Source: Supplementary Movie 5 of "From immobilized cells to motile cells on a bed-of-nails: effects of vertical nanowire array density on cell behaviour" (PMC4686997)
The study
The authors culture L929 mouse fibroblasts on gallium phosphide nanowires (80 nm diameter, about 4 µm long) at 0.1, 1 or 4 nanowires per µm², with flat polystyrene and flat gallium phosphide as controls, and examine migration, division and morphology.

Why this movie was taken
It is one of the time-lapse movies used for cell tracking. The printed label reads 4 µm⁻², 4 µm long, the densest array. Imaging is label-free phase holographic microscopy (633 nm laser), so grey levels come from the reconstructed hologram, not from a fluorescent marker. The green circles and lines appear to be the tracking overlay (cell centre and path). Single panel. At this density images were saved every 2 min, and several were discarded because light scattered by the nanowires made them too noisy. The printed clock runs from 00:00 to 09:32 (hh:mm) in the usable frames. A scale bar is drawn, but its length is not given. The analysis subtracted average displacement to correct for sample drift; whether this overlay is corrected is not stated.

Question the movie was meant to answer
How do the positions of individual cells on this array change over time, if at all?

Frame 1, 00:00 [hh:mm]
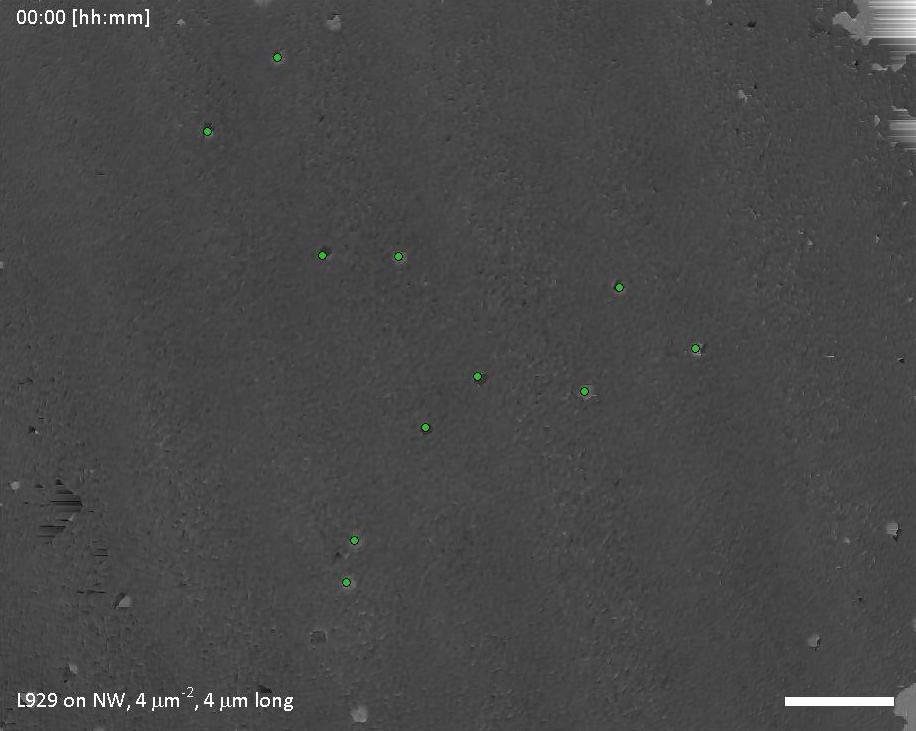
L929 fibroblasts are sitting on a forest of nanowires about half a micrometre apart on average, far closer together than a cell is wide, so each cell must meet many tips at once. On flat surfaces, fibroblasts crawl by pushing out a lamellipodium through actin polymerization, anchoring it with integrin adhesions, and pulling the rear forward with myosin contraction. In earlier work on the same cells and wire material, membrane wrapped each wire, and cells over crowded patches were thought to lie on a "bed of nails" without touching the base [PMC4282547]. Here the cells probably bear on the tips, with adhesion limited to small contacts that may bend under traction, but this view from above cannot show that. The movie tests whether cells can still turn adhesion and contraction into displacement.

At the start, eleven tracked cells lie scattered and mostly well separated, so crowding should restrict few of them. Each shows only a small, compact phase disturbance around its marker, with no clear lamella or long tail. That suggests rounded, poorly spread cells, although each marker hides the middle of its body and nanowire scatter could mask thin protrusions. No paths have accumulated yet, so motility cannot be judged. Untracked bodies nearer the edges may be cells or debris.

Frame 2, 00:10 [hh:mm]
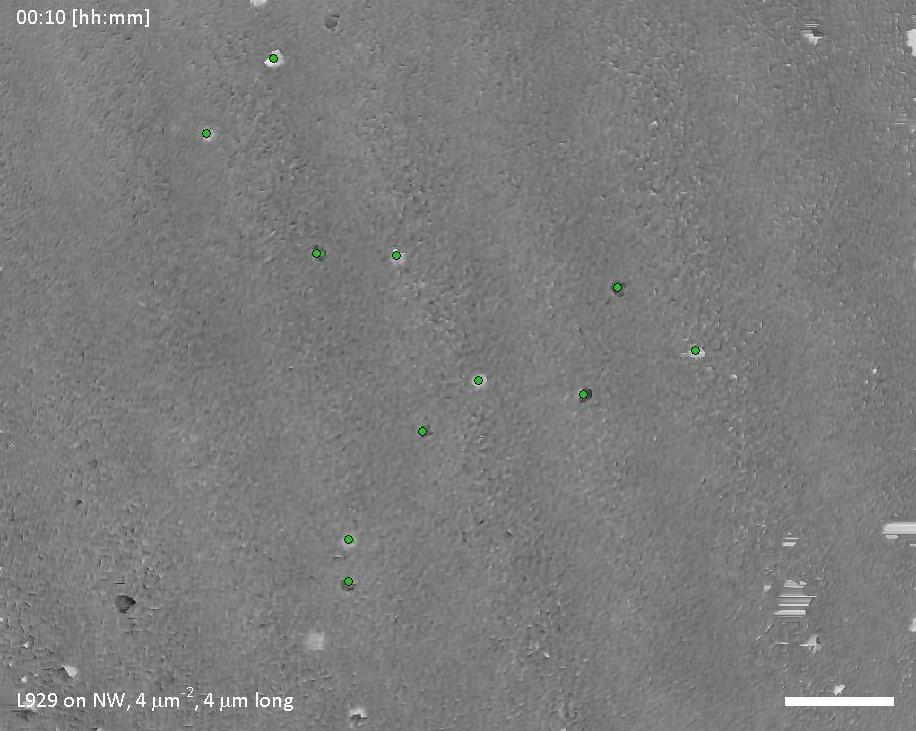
The fibroblasts have stayed essentially where they were: over ten minutes all eleven tracked cells shifted by less than the width of their own marker. The shifts are not all in one direction, so drift of the whole sample cannot explain every one. The largest belong to the left cell of the central upper pair and to the upper cell of the lower pair, while that cell's close neighbour barely moved. These may be early crawling steps, but a compact cell can also shift its apparent centre by wobbling on its contacts, and marker placement in a noisy hologram adds error of similar size.

Each cell still looks small and compact, with no clear lamella or trailing tail to suggest a polarized, migrating cell. Some have switched between bright and dark relative to their surroundings, which probably reflects phase reconstruction rather than a change in thickness. Ten minutes is short for fibroblast crawling, so this does not yet show that the nanowires hold the cells back.

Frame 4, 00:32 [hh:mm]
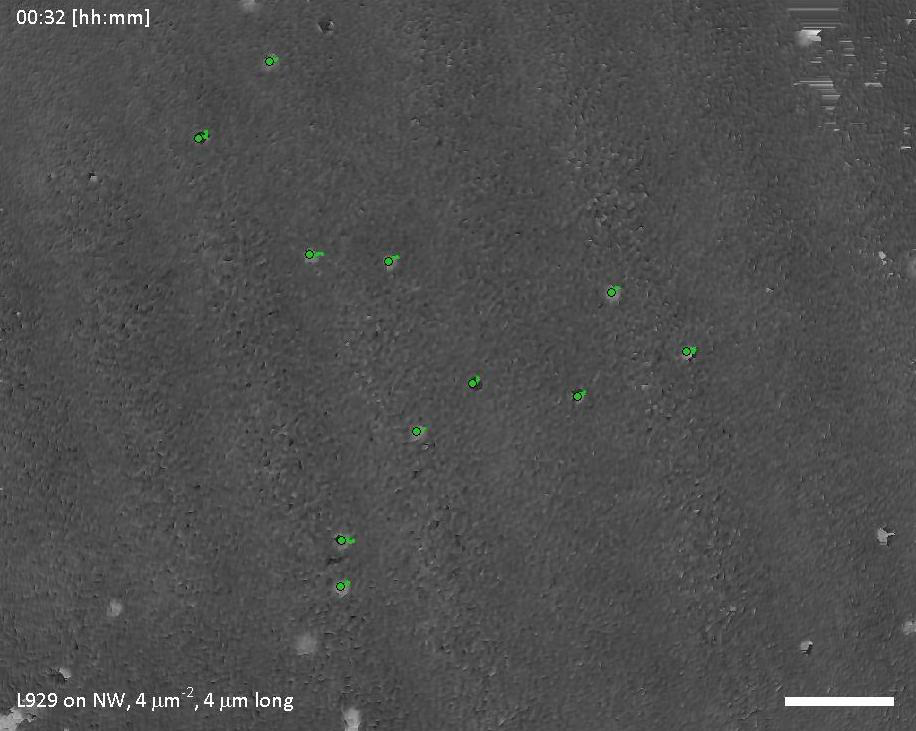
The fibroblasts have hardly moved relative to one another; the substrate beneath them has probably shifted instead. All eleven tracked cells now trail short paths pointing the same way, toward the lower left, and untracked bodies near the edges moved by about the same amount in the same direction. Independently crawling cells would not share a heading, so this looks like stage or sample drift, which the overlay apparently does not remove.

Once the shared shift is subtracted, each cell is left with less than half a marker width of its own displacement, close to the likely placement error. The lower pair lie slightly farther apart, but too little to show crawling. No cell shows a clear leading lamella or a stretched rear, so any protrusion or contraction on the tips is not producing measurable travel yet. The small shifts I called possible early steps at 00:10 are more safely read as placement noise plus drift.

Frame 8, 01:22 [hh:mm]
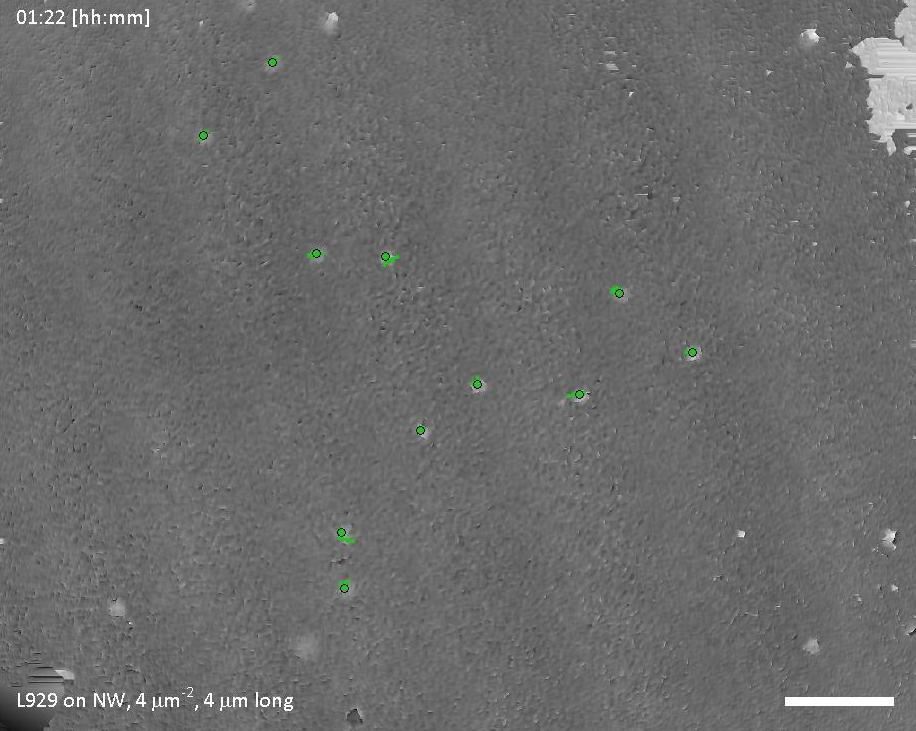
A few fibroblasts now seem to be shifting on their own, while most remain held in place. The common drift has reversed: most tracked cells and the untracked edge bodies moved slightly back, so many paths have folded onto themselves.

Against that drift, the upper cell of the lower pair has moved about one marker width away from its neighbour, in small steps the same way. That makes the slight widening I dismissed at 00:32 look like the start of real movement. The central upper pair has drawn closer by a similar amount. Probably these cells are making and releasing tip contacts slowly, allowing creep without sustained crawling.

The lower right cell behaved differently: its centre jumped toward the left around 00:50, then returned by 01:12, and its body now looks slightly elongated. This could be a brief extension that failed to hold and was pulled back, although placing a centre on an elongated, noisy body could mimic it. No cell shows a clear lamella.

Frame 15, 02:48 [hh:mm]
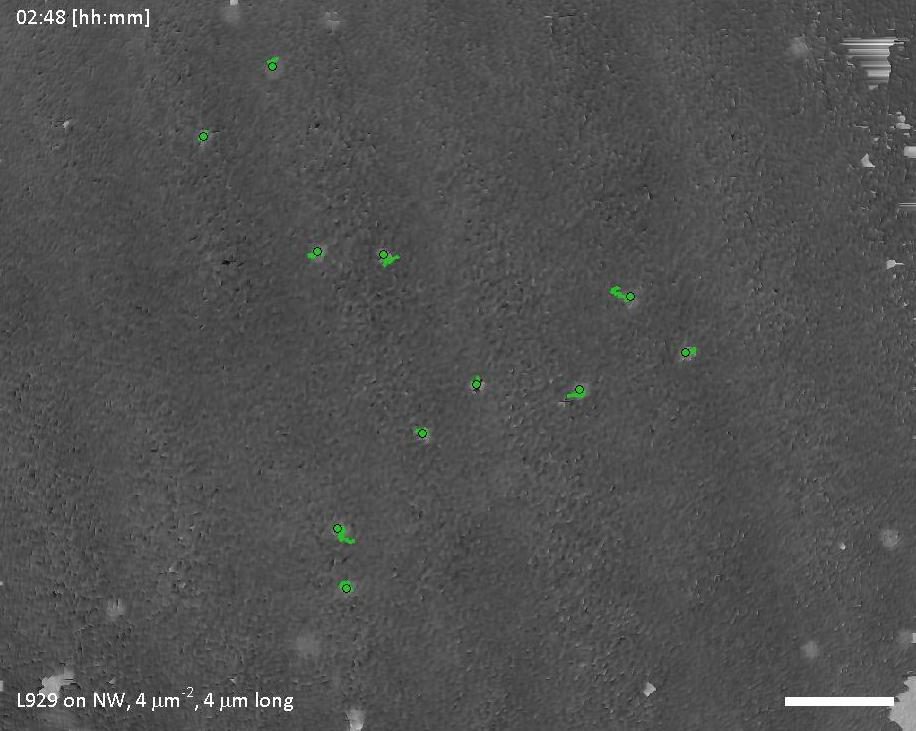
Two neighbouring fibroblasts at the right are creeping toward each other, while most of the population stays anchored. The upper cell of this pair has moved a little over one marker width and the lower one somewhat less, each in many small steps, closing about a sixth of the gap. Common drift is now negligible because the untracked bodies barely shifted, so these steps belong to the cells. Each cell is probably releasing a few tip contacts at one side and forming new ones at the other. Their convergence may be chance, since two paths cannot show attraction.

The upper cell of the lower pair has edged further from its neighbour, supporting the slow creep I proposed at 01:22. That neighbour shifted and came back, and the lower right cell wavered before a small late step, as if cells can rock or deform without relocating. The closing of the central upper pair has nearly stopped. No cell has divided, and none shows the clear lamella of sustained crawling, though scatter could hide a thin one.

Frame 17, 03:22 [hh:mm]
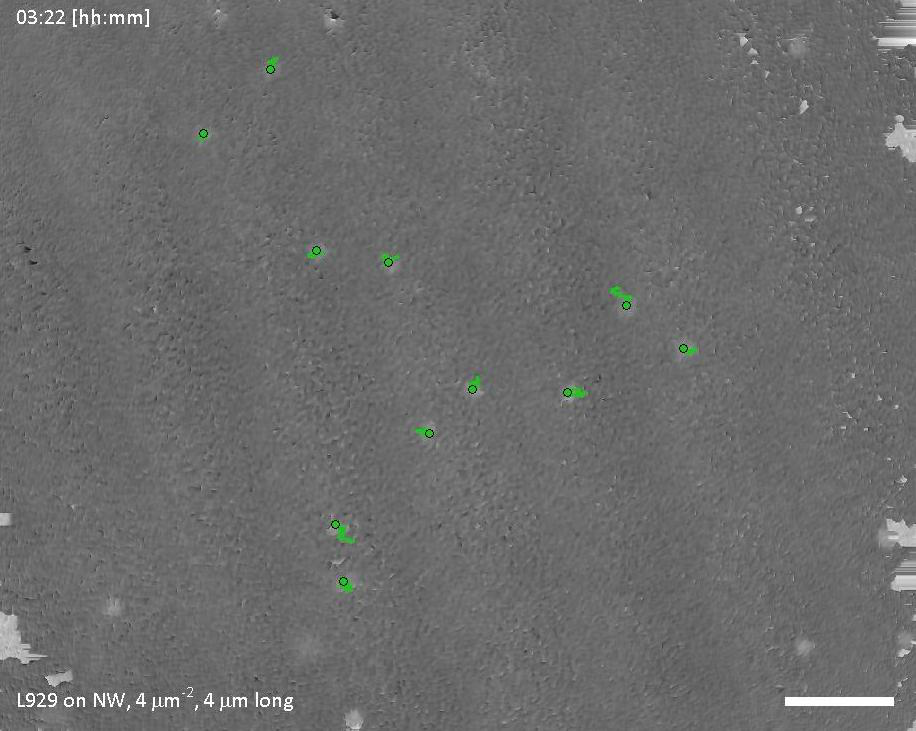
The fibroblasts keep shuffling locally, but their headings do not last. In the converging pair at the right, the upper cell turned about ninety degrees away from its earlier course, moved roughly one marker width by 03:06, then nearly paused. The gap still shrank, but the turn gives no sign of steady pursuit. The right cell of the central upper pair moved back along its old track, undoing part of the approach I described at 01:22. The lower right cell again moved left, this time over two successive steps, so its earlier excursion may belong to a repeated back-and-forth.

Probably contraction shifts a body when some tip contacts release, while the remaining contacts limit net travel; marker placement on a deforming cell could contribute. In the lower pair, the upper cell swung sideways and back while its neighbour stepped toward it, so their slow separation has paused. Edge bodies shifted only slightly, so drift cannot explain these opposing movements. No cell has divided.

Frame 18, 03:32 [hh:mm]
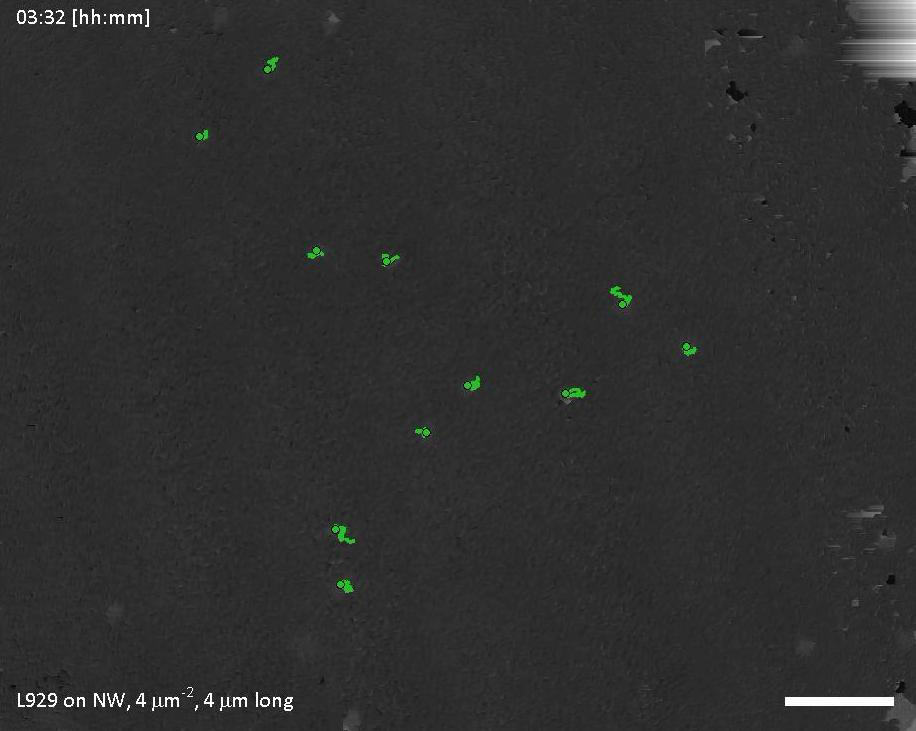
The fibroblasts stay essentially where they were, rocking on their contacts rather than travelling. Over these ten minutes every tracked cell moved less than one marker width, and the headings differ. The largest shifts belong to the central cell to the left of the lower right cell, which moved up and left, and to the upper cell of the lower pair, which slipped back toward its neighbour.

The right-hand pair moved slightly apart, each cell giving back part of its approach, which further weakens any idea of attraction. The lower right cell did not swing back as it did around 01:12. It has kept its leftward position, so this second move may be real relocation, perhaps because new tip contacts held.

Shifts this small are close to placement error, so only their persistence will tell. The whole field darkened together, background included, which reflects phase reconstruction rather than cell thickness. No cell has divided or shows a clear lamella.

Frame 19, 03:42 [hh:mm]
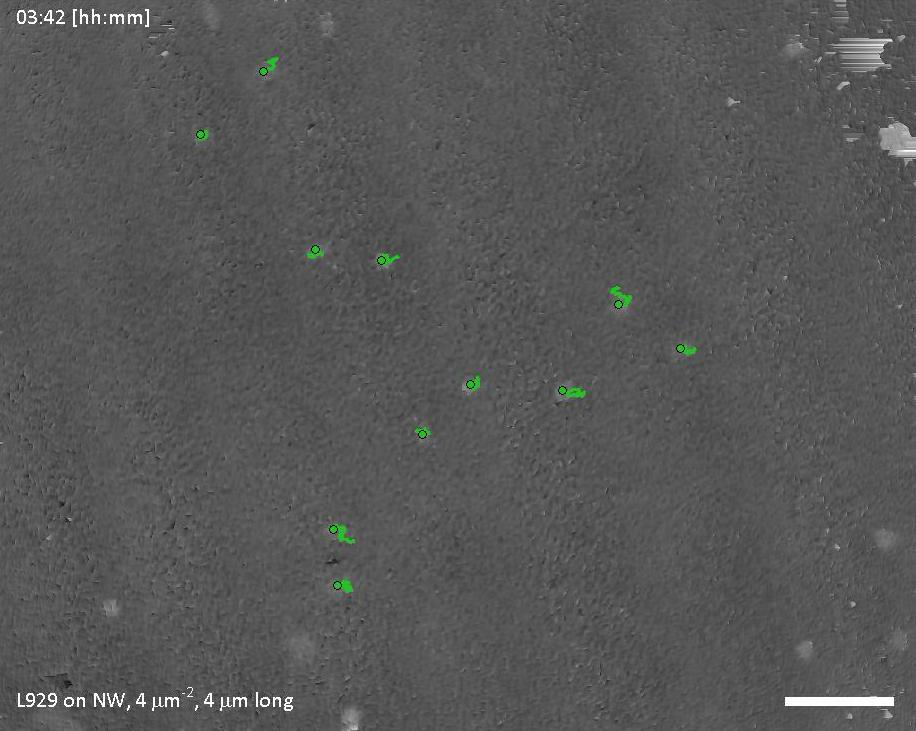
The fibroblasts remain held near their spots. Nine of the eleven tracked cells shifted slightly toward the left, as did several untracked edge bodies, though unevenly, so part of this is probably renewed sample drift rather than a shared heading. Every shift is less than one marker width.

Against that trend, the central cell left of the lower right cell moved the opposite way, undoing part of its previous step. That reversal favours rocking on its contacts or placement error over relocation. The right cell of the central upper pair again moved toward its partner, closing about half a marker width, so its separation and approach alternate.

The lower right cell still holds its leftward position, which modestly supports my suggestion that new tip contacts took hold there. In the right-hand pair, both cells moved left together and the gap barely changed, so their convergence has stalled. No cell has divided or shows a clear lamella; the brighter field reflects reconstruction.

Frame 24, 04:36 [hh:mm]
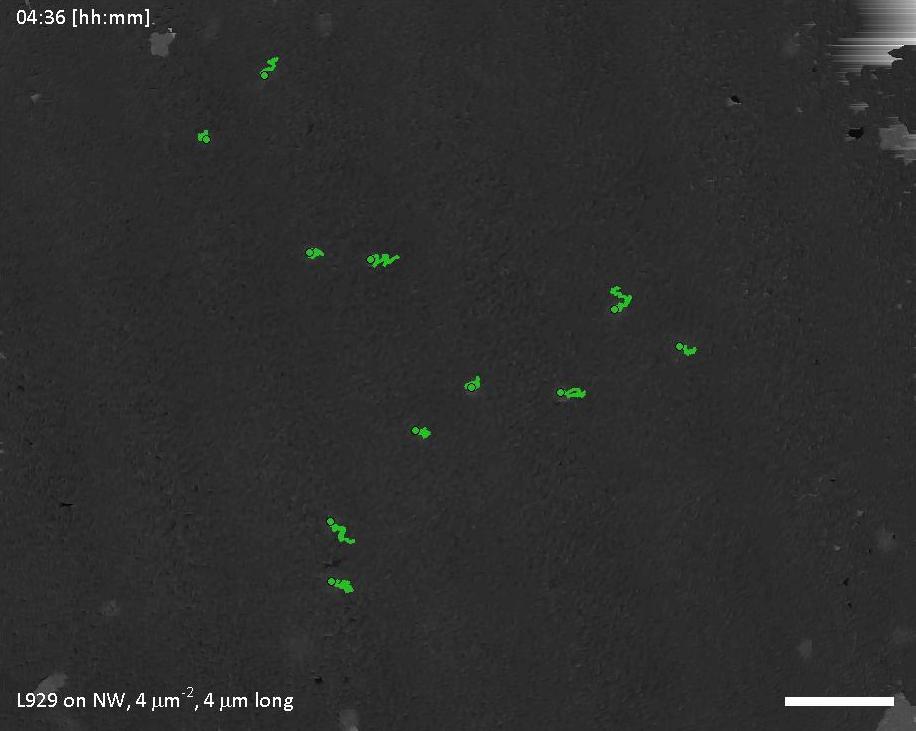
Most fibroblasts stay anchored, and the few that shift creep too slowly to count as sustained crawling. Over this nearly hour-long interval, several cells hardly changed net position and none moved much more than one marker width. The identifiable untracked bodies stayed almost still, so drift contributes little.

The right cell of the central upper pair moved farthest, heading toward its partner. It stepped early, slid partly back, then stepped again, while the partner moved the same way more slowly, so their gap shrank only slightly. The upper cell of the lower pair held still at first, then moved away from its neighbour after about 04:06. Their separation has thus resumed after the pause at 03:22, making slow real movement there more convincing.

The lower right cell still keeps its leftward position, consistent with contacts that have held. Probably only some tip contacts turn over at once, so contraction yields brief steps and partial recoil. No division is visible, and scatter could hide thin protrusions.

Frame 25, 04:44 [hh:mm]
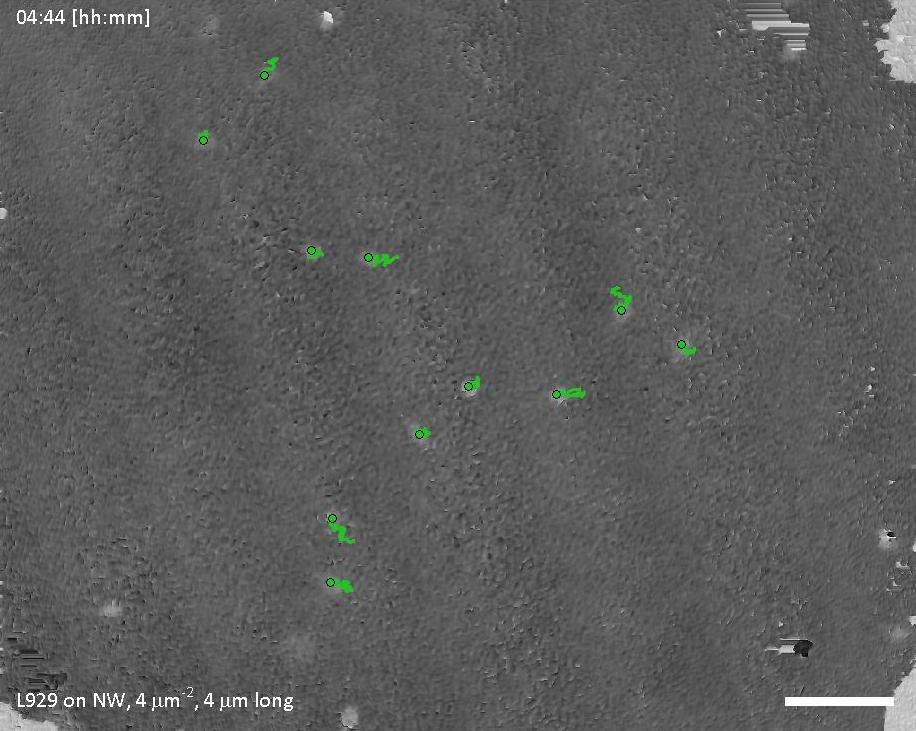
The fibroblasts remain anchored over these eight minutes, with local shifts in differing headings and no sustained crawl. The upper cell of the right-hand pair moved farthest, just under one marker width, partly reversing its recent leftward excursion and bringing it slightly nearer its neighbour. Nearly every other cell moved about half a marker width or less, and the uppermost cell did not move. Untracked bodies near the lower edge stayed in place, so drift cannot explain these differences, though placement error could explain the smallest.

The lower right cell edged a little farther left, consistent with contacts that continue to hold there. The upper cell of the lower pair again moved slightly away from its neighbour, extending the slow separation. Probably contraction rocks each body over tip contacts that mostly stay attached. The changed reconstruction makes compact pale bodies easier to see beside several markers, but none shows a clear lamella or division.

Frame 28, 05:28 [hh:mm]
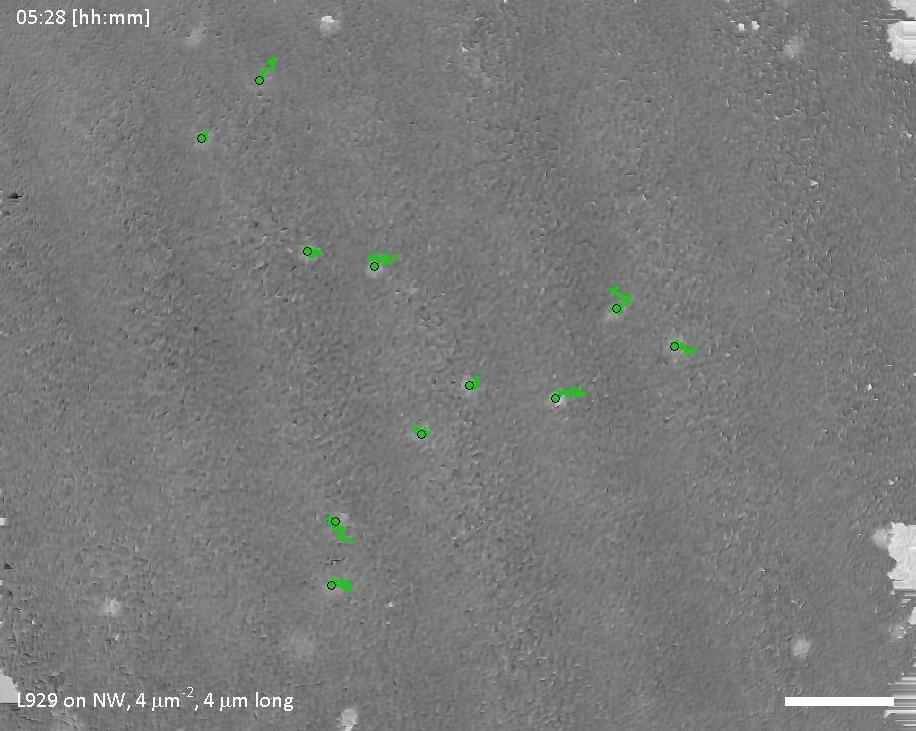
The fibroblasts are still making brief local steps without a lasting heading, so their movement yields little net travel. The right cell of the central upper pair moved farthest, a little over one marker width: by 04:58 it had backed away from its partner, by 05:14 it had stepped sideways off its old track, and then it nearly stopped. This undoes much of the approach I described at 04:36. Probably contacts on one side let go and the body recoiled toward those still holding.

The central cell nearest the lower pair swung out by 04:58 and was back by 05:28, either rocking or a placement error. Both right-hand cells shifted left and held, their gap unchanged. The lower pair stopped separating, which weakens the steady trend I proposed. The uppermost cell is an exception, creeping farther along its existing course.

Untracked interior bodies barely moved, so drift explains little. No cell divides or shows a clear lamella.

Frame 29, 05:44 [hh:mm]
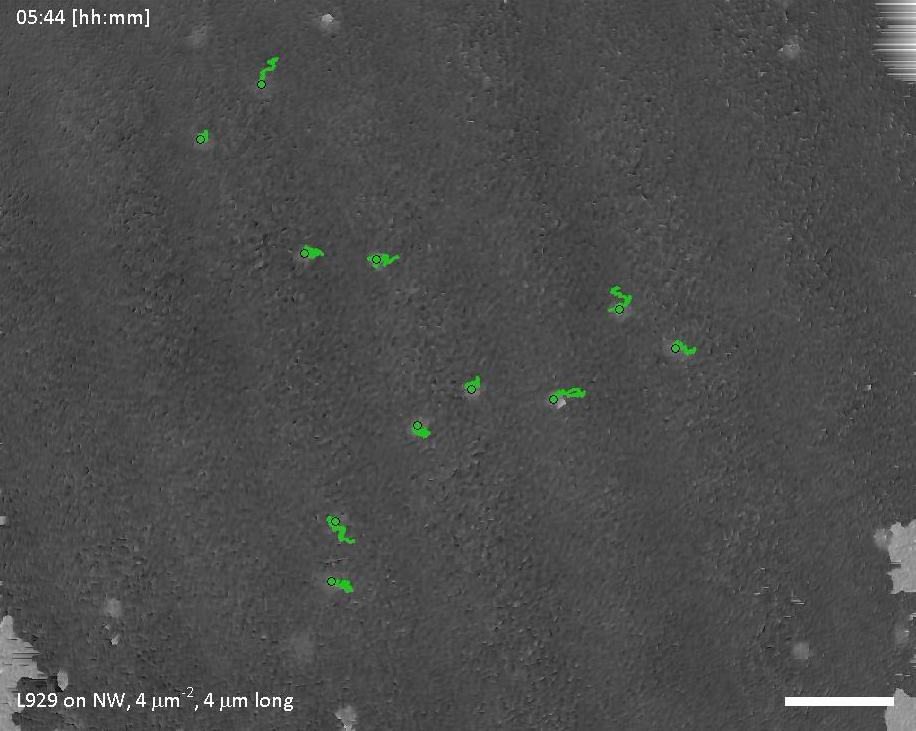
The fibroblasts are still rocking around fixed spots, and over these 16 minutes most moved half a marker width or less. The central cell nearest the lower pair moved farthest, about one marker width away from that pair. It made an excursion and came back before 05:28, so a second one suggests its body swings on held contacts, though placement error remains possible.

The right cell of the central upper pair undid most of the sideways step I described at 05:28 and is back on its old track, so its contacts had probably not re-formed at the new place. In the lower pair, the lower cell edged toward its stationary neighbour, narrowing the gap again. The uppermost cell crept slightly farther from its starting point, still the most persistent mover. The lower right cell keeps its leftward position; the bright patch beside its marker may be its thicker part or a phase-reconstruction error, and does not show division.

Untracked bodies barely moved, so drift explains little.

